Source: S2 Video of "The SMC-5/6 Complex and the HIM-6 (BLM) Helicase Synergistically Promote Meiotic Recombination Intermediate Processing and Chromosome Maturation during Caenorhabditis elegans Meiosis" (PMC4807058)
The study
The authors ask how two factors, the SMC-5/6 complex (related to cohesin and condensin) and HIM-6 (the worm version of the human BLM helicase), contribute to meiotic DNA repair and chromosome behaviour in Caenorhabditis elegans, by comparing wild type, single mutants and double mutants.

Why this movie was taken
It is one of a set of live recordings of meiosis I and II, one per genotype. This one is the him-6(ok412) single mutant; the allele disrupts the HIM-6 helicase domain. The embryo was dissected into growth medium and mounted on an agarose pad. Single panel, grey scale, widefield DeltaVision microscope. The only signal is histone tagged with GFP (label "GFP-HIS"), which marks chromosomes and nuclear DNA. The printed clock runs from 0'00" to 41'30", about 30 s per movie frame; the methods state image capture every 10 s. No scale bar is shown. The text at top left at the start gives rotation, crop and intensity settings.

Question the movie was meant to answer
How do the chromosomes behave and separate during the meiotic divisions when HIM-6 is defective?

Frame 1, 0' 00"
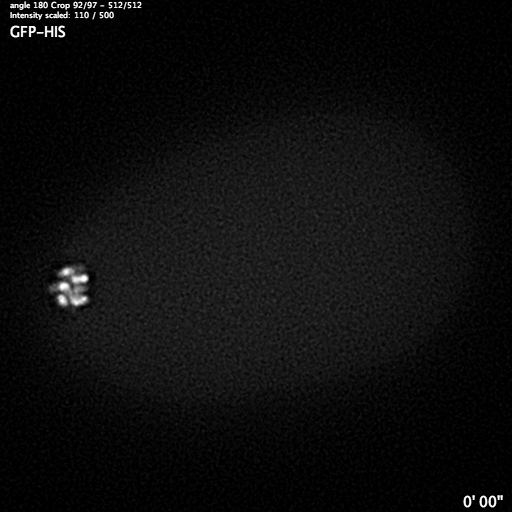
This is a newly fertilised *C. elegans* egg, in which the maternal chromosomes still have to complete two meiotic divisions. Normally, six bivalents, each a homolog pair held by a crossover and sister cohesion, line up on a small acentrosomal spindle at the cortex. Anaphase I separates homologs and anaphase II separates sisters, with one set discarded into a polar body each time. The retained set then forms the oocyte pronucleus.

HIM-6, the BLM helicase, processes recombination intermediates and promotes crossovers. In other work, *him-6* mutants make fewer crossovers, leaving some homologs as unlinked univalents that can segregate at random. Unresolved DNA links could also hold separating chromosomes together. The movie tests whether the sets part cleanly.

Here the chromosomes are condensed and have not separated into two sets: GFP-histone marks a tight cluster of distinct short bodies at one end of the egg, probably the anterior, close to the cortex. This fits prometaphase or metaphase of meiosis I, although the spindle is unlabelled. The bodies overlap, so I cannot count them or tell bivalents from univalents. The faint cytoplasmic haze is probably unincorporated histone. No sperm DNA is visible, perhaps because it lies outside the focal planes shown.

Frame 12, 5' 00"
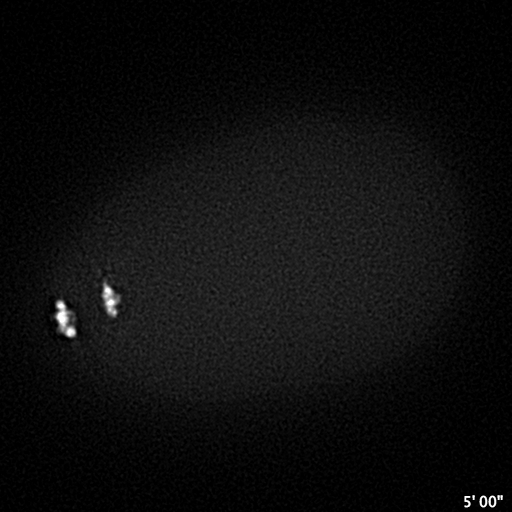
The egg has gone through anaphase I. GFP-histone now marks two compact, roughly parallel chromosome sets, one against the cortex and one deeper, about a tenth of the egg's length apart. The cluster began to part into outer and inner groups by about 1'30", so the first frame was probably metaphase I or very early anaphase. The outer set was indistinct around 3'00" to 4'00", probably because it tilted out of focus, so I cannot follow its separation continuously.

In other work, separase cuts the cohesin joining homologs, and microtubules lengthening between the sets help push them apart. The outer set should enter the first polar body, although its extrusion is not visible yet.

Despite defective HIM-6, no bridge or lagging chromosome is visible between the sets at 5'00". Thin DNA threads could escape detection, and univalents could still have segregated unequally, because individual chromosomes cannot be counted in either set.

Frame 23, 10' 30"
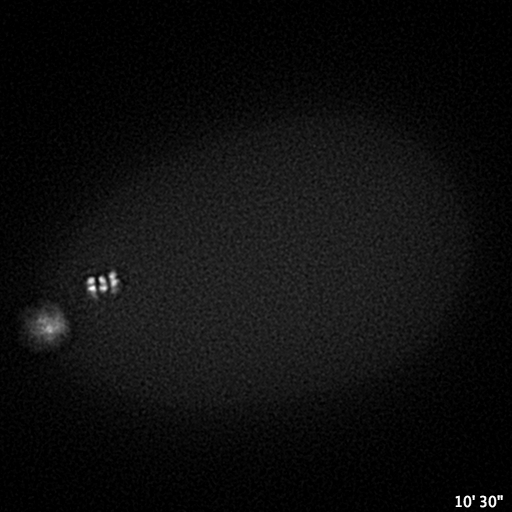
The egg has moved straight from anaphase I into meiosis II, with no sign of the chromosomes decondensing into a nucleus. The retained set stayed compact until about 6'00", loosened into separate bodies by 7'00", then gathered into a row by 9'00" that still holds at 10'30". This fits a second spindle assembling around the chromosomes and aligning them, so the egg is probably at or near metaphase II.

Several bodies are two-lobed across the row, as expected of sister chromatids still joined by the remaining cohesin and facing opposite poles. The row runs inward from the anterior end, so the unlabelled spindle probably lies across that direction and has not yet turned toward the cortex.

The outer set rounded up at the egg's edge, probably as the first polar body. It blurred at 6'30", was sharp and compact again from 7'00" to 8'00", and has been blurred since 9'00", so the haze is a focus change rather than decondensation. No chromatin visibly links it to the retained set. Three bodies are distinct, but others may overlap or lie out of focus, so this does not show chromosome loss in *him-6*.

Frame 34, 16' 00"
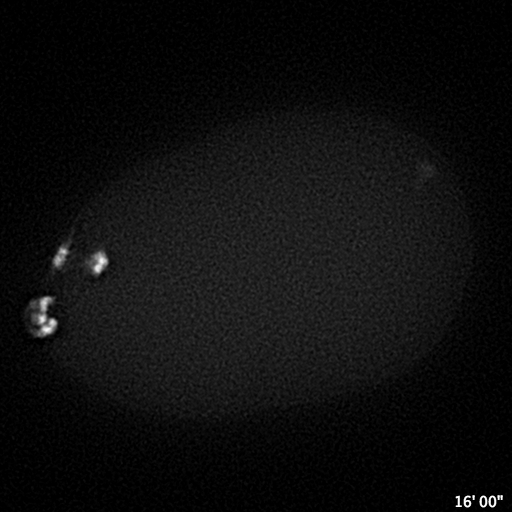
The egg has carried out anaphase II, giving up one set of sister chromatids to the cortex and keeping the other. The two-lobed bodies opened into two facing rows by 12'30", as expected once separase cuts the remaining sister cohesin. At 13'00" the two rows were still joined by weak signal at the end nearest the first polar body, but the wild-type egg shows a similar link at this short separation and the gap was clear by 13'30". The axis of separation then swung until, by 14'00", one set lay along the cortex and the other deeper. In other work, dynein turns this spindle, which lets the cortex pinch off one set; here the spindle is unlabelled. By 16'00" the sets are a little under a tenth of the egg's length apart. The outer one should enter the second polar body.

No lasting bridge or laggard joins them, although thin DNA could be missed. The faint streak beside the outer set follows the cortex, so it is not evidence of a bridge.

The first polar body has come into focus with several clumps of condensed chromatin, supporting its earlier identification. A faint patch at the opposite end, first visible at 13'00" and clear from 14'00", is probably sperm DNA, which supports calling the meiotic end anterior.

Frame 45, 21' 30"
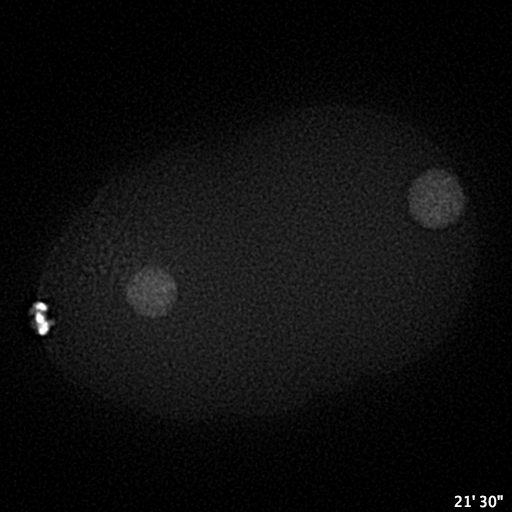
The egg has left meiosis and is rebuilding nuclei around both parental genomes. The retained maternal chromosomes loosened into several clumps by 18'00", shared one round, patchy nucleus by 18'30" and filled it evenly by 19'30". As CDK activity falls, a nuclear envelope probably re-forms and nuclear import swells the pronucleus, spreading GFP-histone through a larger volume. It has also moved inward from the cortex. It widened by about 40% between 18'30" and 20'30", and has grown more slowly since.

The posterior patch grew into a round pronucleus, confirming it as sperm DNA. Its rising GFP-histone signal suggests that paternal chromatin is taking up maternal histone.

The cortex is starting to contract: from 19'30" an indentation has formed on one side near mid-egg, probably the first sign of the pseudocleavage furrow.

The anaphase II outer set stayed condensed at the cortex until 19'00", then blurred into a haze and was lost by about 20'30", probably because the second polar body left the focal plane. The first polar body remains condensed.

In this *him-6* egg, the maternal set formed one pronucleus with no visible bridge or separate micronucleus. That argues against gross separation failure, but not against aneuploidy.

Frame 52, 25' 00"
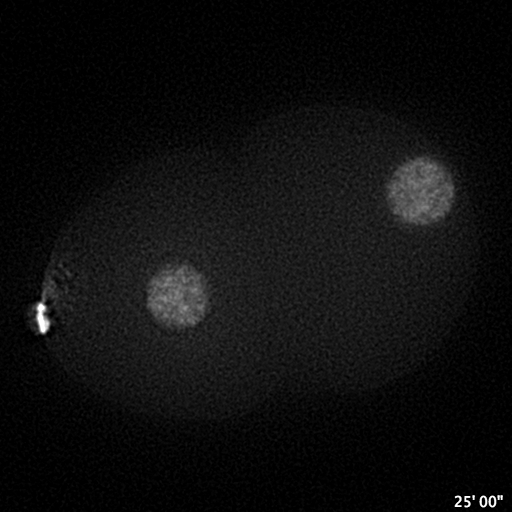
The zygote is preparing both parental genomes for its first mitosis while its cortex contracts in a pattern typical of polarization. Each pronucleus widened by about a fifth, and its GFP-histone signal brightened despite the larger volume. Expansion alone would dilute the signal, so continued histone import is likely, perhaps with DNA replication under way.

The indentation near mid-egg, which began on one side, reached the opposite side by 22'00", was deep on both by 24'00" and persists, fitting the pseudocleavage furrow. In other work, sperm centrosomes locally weaken actomyosin contractility, and the still-contractile anterior cortex forms this temporary furrow as PAR domains separate.

The maternal pronucleus edged toward the egg centre; the paternal one shifted along the posterior cortex, then partly back and slightly inward. Neither has begun a long migration. Polar-body chromatin remains condensed. The *him-6* egg thus keeps progressing, without visible micronuclei.

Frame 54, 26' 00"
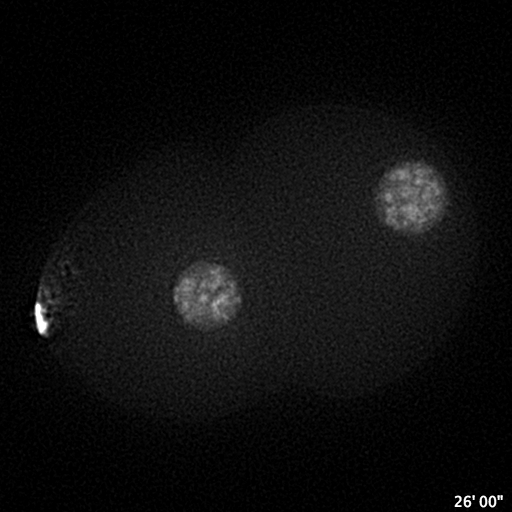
The zygote is starting mitotic prophase while the maternal pronucleus begins migrating toward the paternal one. GFP-histone was finely grained in both pronuclei, but by 26'00" it has gathered into coarser clumps and short strands separated by darker gaps. This fits replicated chromatin beginning to condense, probably as rising CDK activity engages condensin, so DNA replication may be largely finished. Both pronuclei remain round and sharply bounded, suggesting intact envelopes, and have grown slightly.

The maternal pronucleus moved about half its diameter toward the posterior, mostly after 25'30", while the paternal one shifted less, moving inward. In other work, sperm centrosomes send out microtubules, and dynein on the maternal nuclear envelope pulls that pronucleus along them; neither is labelled here. The pseudocleavage furrow persists.

Both genomes are condensing together, so this *him-6* egg shows no obvious lag of the maternal chromatin. Individual chromosomes are not yet resolved, so maternal aneuploidy remains untested.

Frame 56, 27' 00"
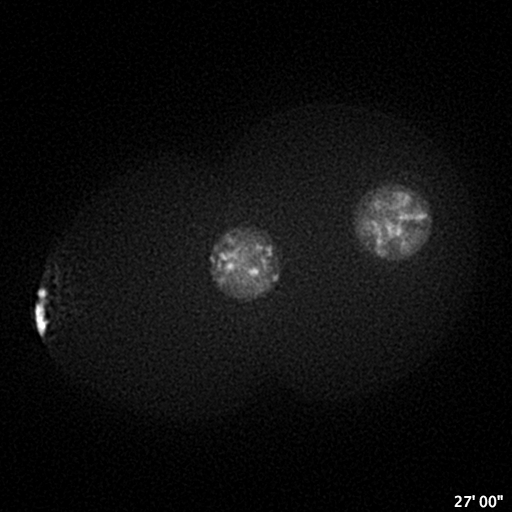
The zygote is bringing its parental genomes together faster while both continue through prophase. The maternal pronucleus travelled about three-quarters of its diameter toward the posterior, mostly after 26'30", and now lies level with the still-present pseudocleavage furrow. The paternal pronucleus also moved inward, more slowly, so the gap between them roughly halved. This acceleration fits the maternal envelope engaging more of the sperm asters' microtubules, letting dynein pull harder, although neither is labelled.

GFP-histone resolved from coarse clumps into thick threads by 26'30". By 27'00" the paternal pronucleus shows long strands, while the maternal one shows short, compact bodies, many near its edge. The difference may reflect a section through the maternal interior that cuts envelope-associated chromosomes crosswise, rather than earlier condensation. Unincorporated histone probably produces the even nuclear haze, whose sharp edge suggests that both envelopes remain closed.

The maternal bodies cannot be counted as chromosomes because one plane misses or cuts them, so *him-6* aneuploidy remains untested.

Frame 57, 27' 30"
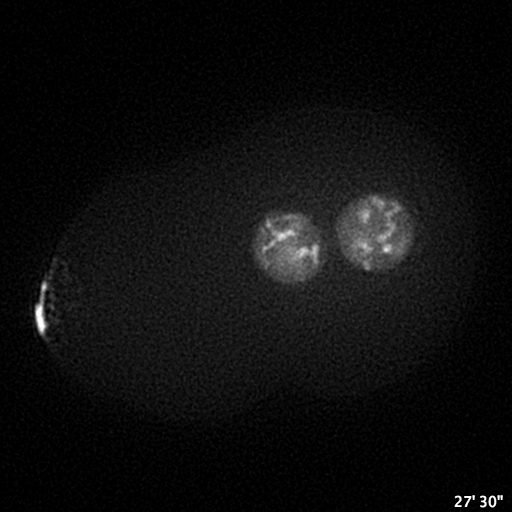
The zygote has almost brought its parental genomes together in the posterior half, where *C. elegans* pronuclei normally meet. In 30 s the maternal pronucleus moved about 0.6 of its diameter and passed the furrow, while the paternal one moved inward roughly half as far. The gap has shrunk to about a fifth of a diameter, but they do not yet touch. The larger maternal movement still fits dynein pulling it along sperm-aster microtubules, while the paternal pronucleus probably travels with its attached centrosomes.

GFP-histone now shows long strands in the maternal pronucleus and mostly compact bodies in the paternal one, the reverse of 27'00". Chromosomes would not lengthen again in prophase, so this supports the earlier sectioning explanation, perhaps with the pronuclei turning as they move, and argues against earlier maternal condensation. Both envelopes still appear closed.

The pseudocleavage furrow is shallower, especially on one side, suggesting that cortical contraction is relaxing. Maternal chromosome number in this *him-6* egg remains unresolved.

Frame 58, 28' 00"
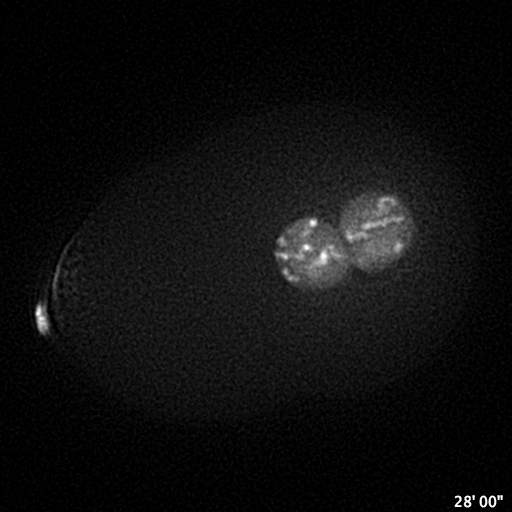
The zygote's parental pronuclei have met in its posterior half. The maternal pronucleus covered about a third of its diameter and closed the gap, while the paternal one barely moved, so this last step was almost entirely maternal. This fits dynein drawing the maternal envelope in until it reached the sperm asters, which probably sit near the junction but are unlabelled. The chromatin of the two remains in separate round compartments with a clear boundary, so the genomes have met but not mixed. Both envelopes probably remain closed, since the nuclear histone haze still ends sharply.

GFP-histone again shows compact bodies in the maternal pronucleus, many along its anterior edge, and long strands in the paternal one. This second swap strengthens the sectioning explanation. The chromosomes still cannot be counted, so *him-6* aneuploidy stays open.

The pseudocleavage furrow has regressed, leaving a smooth oval outline as the cortex relaxes. The joined pronuclei have not begun moving to the egg centre or clearly rotating.

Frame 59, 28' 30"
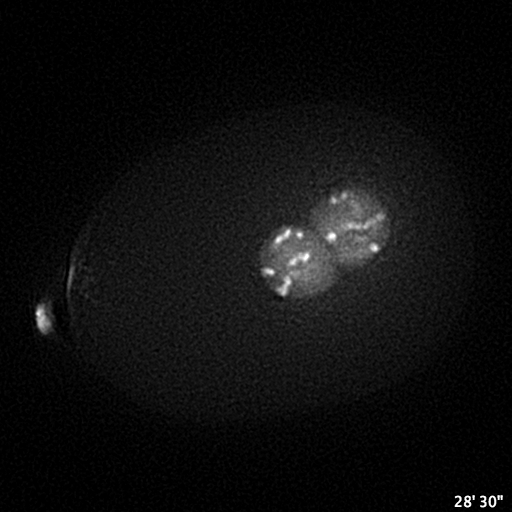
The zygote has begun carrying its joined pronuclei back toward the egg centre, turning them slightly on the way. In 30 s the pair shifted anteriorly by about a quarter of a pronuclear diameter. The paternal pronucleus moved further than the maternal one, so they now press closer together. The line joining them tilted by roughly 10–15°, which may be the start of rotation. In other work, dynein pulling on centrosomal microtubules centres the complex and turns the centrosome pair onto the long axis; neither is labelled here.

The cell has also rounded at its anterior pole, which drew back by about 8% of the egg's length in the same 30 s. The polar body stayed behind, separated from the cell by a dark gap, so it probably adheres to the eggshell. A mitotic rise in cortical tension could cause this rounding, although no cortical marker shows it.

Condensation is advancing. GFP-histone in the maternal pronucleus is now concentrated in a few brighter, thicker rods with clearer space between them, mostly away from the junction. The paternal pronucleus still shows a thinner strand among compact bodies, but sectioning could explain that difference. The sharp-edged haze suggests both envelopes remain closed, and the genomes stay separate.

About five maternal profiles are in focus, but some could belong to one chromosome and others lie out of plane, so this is not a chromosome count for *him-6*.

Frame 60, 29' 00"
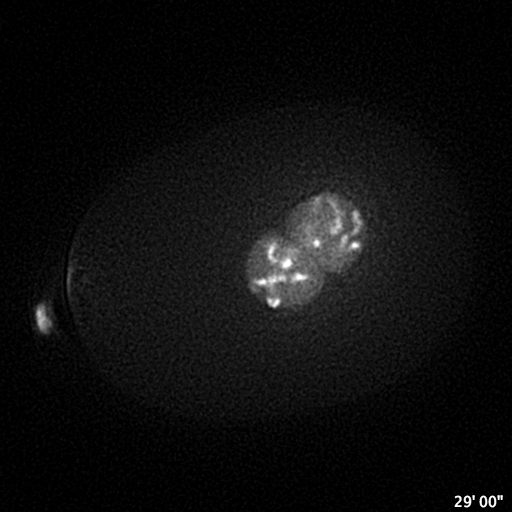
The zygote is still centring its joined pronuclei and turning them. The pair moved anteriorly by about another quarter of a pronuclear diameter, with the paternal pronucleus again moving further, but it remains posterior to mid-egg. The line joining the pronuclei tilted by roughly another 10°, so it now lies more across the egg's long axis. This strengthens the case for rotation. If the unlabelled centrosomes sit on opposite sides of the junction, as in other *C. elegans* zygotes, this turn would bring them toward the long axis for the first spindle. The pronuclei also press closer together, although some of this could be overlap in depth.

Their histone haze still ends sharply, so both envelopes are probably largely intact and the genomes separate. GFP-histone marks a long, straight maternal strand, which could be one chromosome or two end to end, beside compact bodies. Most paternal strands look fainter, which may reflect focus rather than slower condensation. Maternal ploidy in this *him-6* egg therefore remains unresolved.

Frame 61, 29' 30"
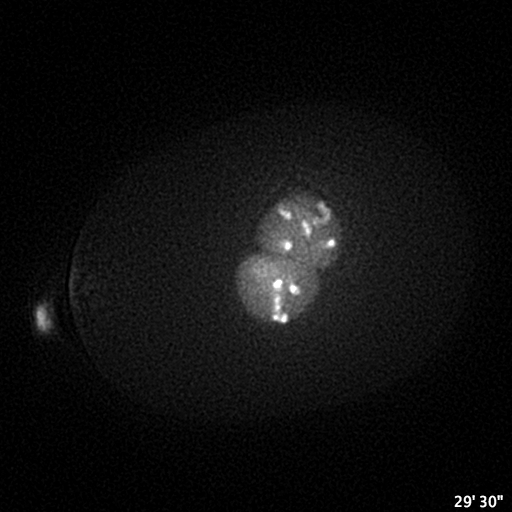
The zygote is now turning its joined pronuclei faster while it keeps centring them. The line through the two pronuclei swung by roughly 20° in 30 s, against about 10° in each of the last two intervals, but still lies about 40° short of perpendicular to the egg's long axis. The pair also moved anteriorly by about a quarter of a pronuclear diameter and sits just posterior to mid-egg. Continued turning in one direction makes directed rotation more likely than jostling, probably through dynein pulling on astral microtubules, which are unlabelled.

The distance between the pronuclear centres barely changed, so the two press together about as much as before. Their sharp-edged haze and visible boundary suggest separate, still enclosed genomes.

GFP-histone now marks mostly short rods and compact bodies in the paternal pronucleus, arguing against delayed paternal condensation. The maternal one shows compact bodies and a beaded line. Turning changes which chromosomes are sectioned, so *him-6* ploidy remains unresolved.

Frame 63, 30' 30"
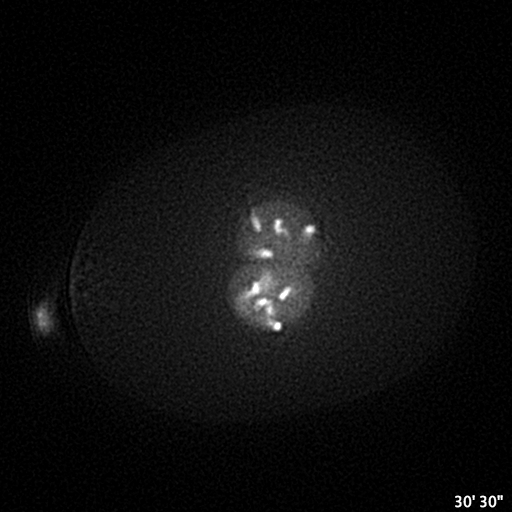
The zygote has brought its joined pronuclei to about mid-egg while they go on rotating more slowly. The pair shifted anteriorly by about a fifth of a pronuclear diameter over the minute, with the paternal pronucleus moving further. The line joining them swung by about 17°, less than in the previous 30 s alone, and still lies about 25° short of perpendicular to the long axis. The slowing suggests that dynein pulling on the unlabelled asters is approaching balance. The centrosomes, if they flank the junction, are not yet fully on the axis for the first spindle.

GFP-histone marks thicker, mostly short rods in both pronuclei, so condensation is probably nearing its end. The nuclear haze has faded by 30'30", most clearly in the paternal pronucleus, while the surrounding cytoplasm brightened slightly. The polar body dimmed too, but no faster than in earlier intervals, so the first leakage through a weakening envelope is more likely than a focus change. The haze remains confined and the genomes separate, so the envelopes have not fully broken down. Overlapping maternal rods still prevent a chromosome count in this *him-6* egg.

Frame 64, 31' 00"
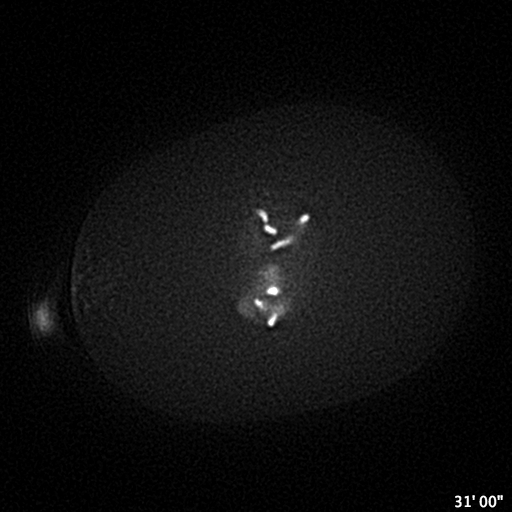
The zygote has opened its pronuclear envelopes to the cytoplasm and is entering prometaphase of its first mitosis. Between 30'30" and 31'00" the histone haze filling each pronucleus disappeared, along with its round edge, while the surrounding cytoplasm brightened by about 15% and the polar body dimmed only slightly. The nuclear histone has therefore spread into the cytoplasm, which a focus change would not explain, and the earlier dimming was probably the start of this leakage. CDK activity probably took the nuclear pores and lamina apart, letting soluble histone escape. Membrane remnants could persist, since only histone is labelled.

The chromosomes have shortened into sharp rods and drawn in slightly along the egg's long axis, as expected if spindle microtubules are starting to capture and push them. They are not yet a metaphase plate, and a gap still separates the parental groups.

The maternal group shows three sharp bodies and about three blurred patches, probably out-of-focus chromosomes. That would be compatible with the normal six, but it is not a reliable count for *him-6* aneuploidy.

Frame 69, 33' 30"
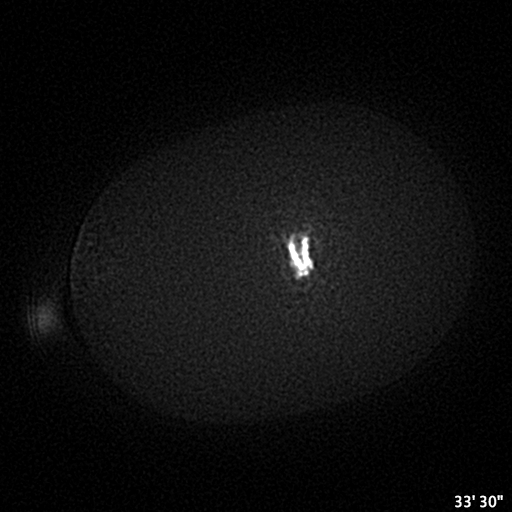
The zygote has completed its first metaphase and is probably entering mitotic anaphase. GFP-histone shows the two parental chromosome groups converging by 31'30" and flattening into one line by 32'00", fitting microtubules capturing and aligning the chromosomes. That line first lay slightly oblique and turned to square across the egg's long axis by 33'00", so the spindle probably finished turning onto that axis during mitosis. A small gap kept the parental halves apart through 32'30" and closed in a continuous plate by 33'00". In other work, remnant membranes between the two genomes break about 30 s before anaphase, just after the chromosomes align [PMC8956289].

By 33'30" that plate has opened into two rows, apart at one end and still meeting at the other, as if separase has begun cutting cohesin between sisters. Holocentric sisters usually part as parallel sheets, so the V could mean uneven separation, persistent links or a tilted plate. One frame cannot show that *him-6* caused it.

The chromosomes also moved from mid-egg posteriorly by about 7% of egg length, fastest in the last 30 s. This fits stronger cortical dynein pulling on the posterior spindle pole, which would prepare an unequal division, although the spindle is unlabelled.

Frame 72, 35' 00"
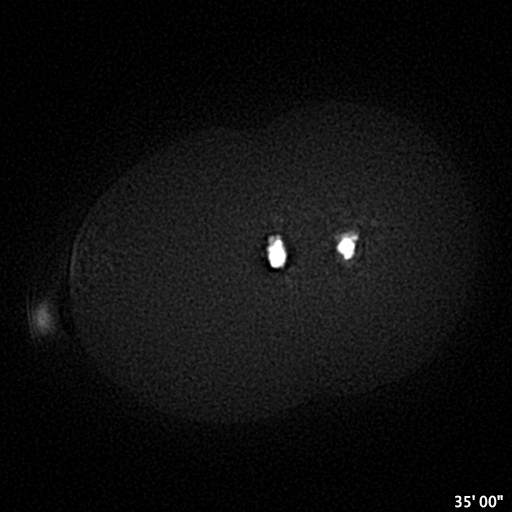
The zygote has completed the chromosome separation of anaphase and is starting cytokinesis. GFP-histone shows the V opening into two free sets by 34'00", with a clear gap about a tenth of the egg's length wide. Separation then slowed, reaching about 17% by 35'00". In the first minute almost all the movement belonged to the posterior set, which also swung sideways and back more than the anterior one. This fits stronger dynein pulling on the posterior pole, elongating and rocking the unlabelled spindle.

No bridge or laggard is visible in this *him-6* egg, so the V was probably a tilted plate or brief unevenness rather than a lasting link. Thin DNA and unequal chromosome numbers could still escape detection.

By 35'00" both sets are compact, and a furrow indents the cortex on both sides, deeper on one, between them. Midzone and astral signals probably activated RhoA and actomyosin there. The furrow lies slightly posterior of mid-egg, presaging a smaller posterior daughter.

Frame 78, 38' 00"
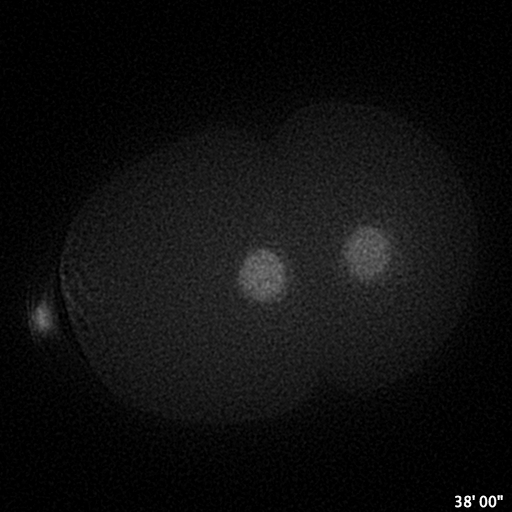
The embryo has gone through telophase and rebuilt one nucleus around each chromosome set, while cytokinesis continues. GFP-histone shows both condensed sets loosening and lengthening across the spindle axis by 36'00", then rounding into smooth nuclei by 37'00" and growing more slowly afterwards. Falling CDK activity probably lets envelopes re-form and nuclear import swell them. The same histone spread through a larger volume would explain most of the dimming, although the posterior nucleus's softer edge suggests some defocus.

The nuclei kept moving apart, from about 17% to 25% of the egg's length, more slowly than in early anaphase; the unlabelled spindle and asters probably drove this. The furrow remains indented on both sides between them, marking a larger anterior domain (future AB) and a smaller posterior one (P1), but histone cannot show whether the membrane has closed.

The nuclei are similar in size, with no visible bridge or micronucleus. Thus this *him-6* embryo shows no gross mitotic separation failure, but its chromosome number remains unknown.

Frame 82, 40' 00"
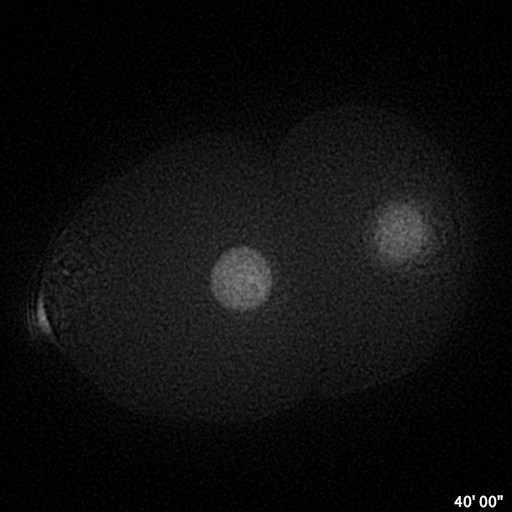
The embryo is returning to interphase as its nuclei move into the two daughter territories, while the cortex relaxes from the rounded shape of division. GFP-histone shows the nuclei separating from about 25% to 35% of the egg's length, at a fairly steady rate. The posterior nucleus made most of the movement up to 39'00" and then slowed, while the anterior one sped up. Astral microtubules probably pull and centre each nucleus, though they are unlabelled.

The anterior nucleus widened by about a quarter while brightening, so it is probably importing histone as it grows. The posterior one widened by about a tenth. In other work AB's nucleus outgrows P1's, but a softer edge makes its size uncertain.

From 39'30" the anterior pole spread back toward the polar body and the furrow flattened on one side. This fits falling cortical tension as the daughters press together, although furrow regression cannot be excluded without a membrane marker. No bridge or micronucleus is visible in this *him-6* embryo.

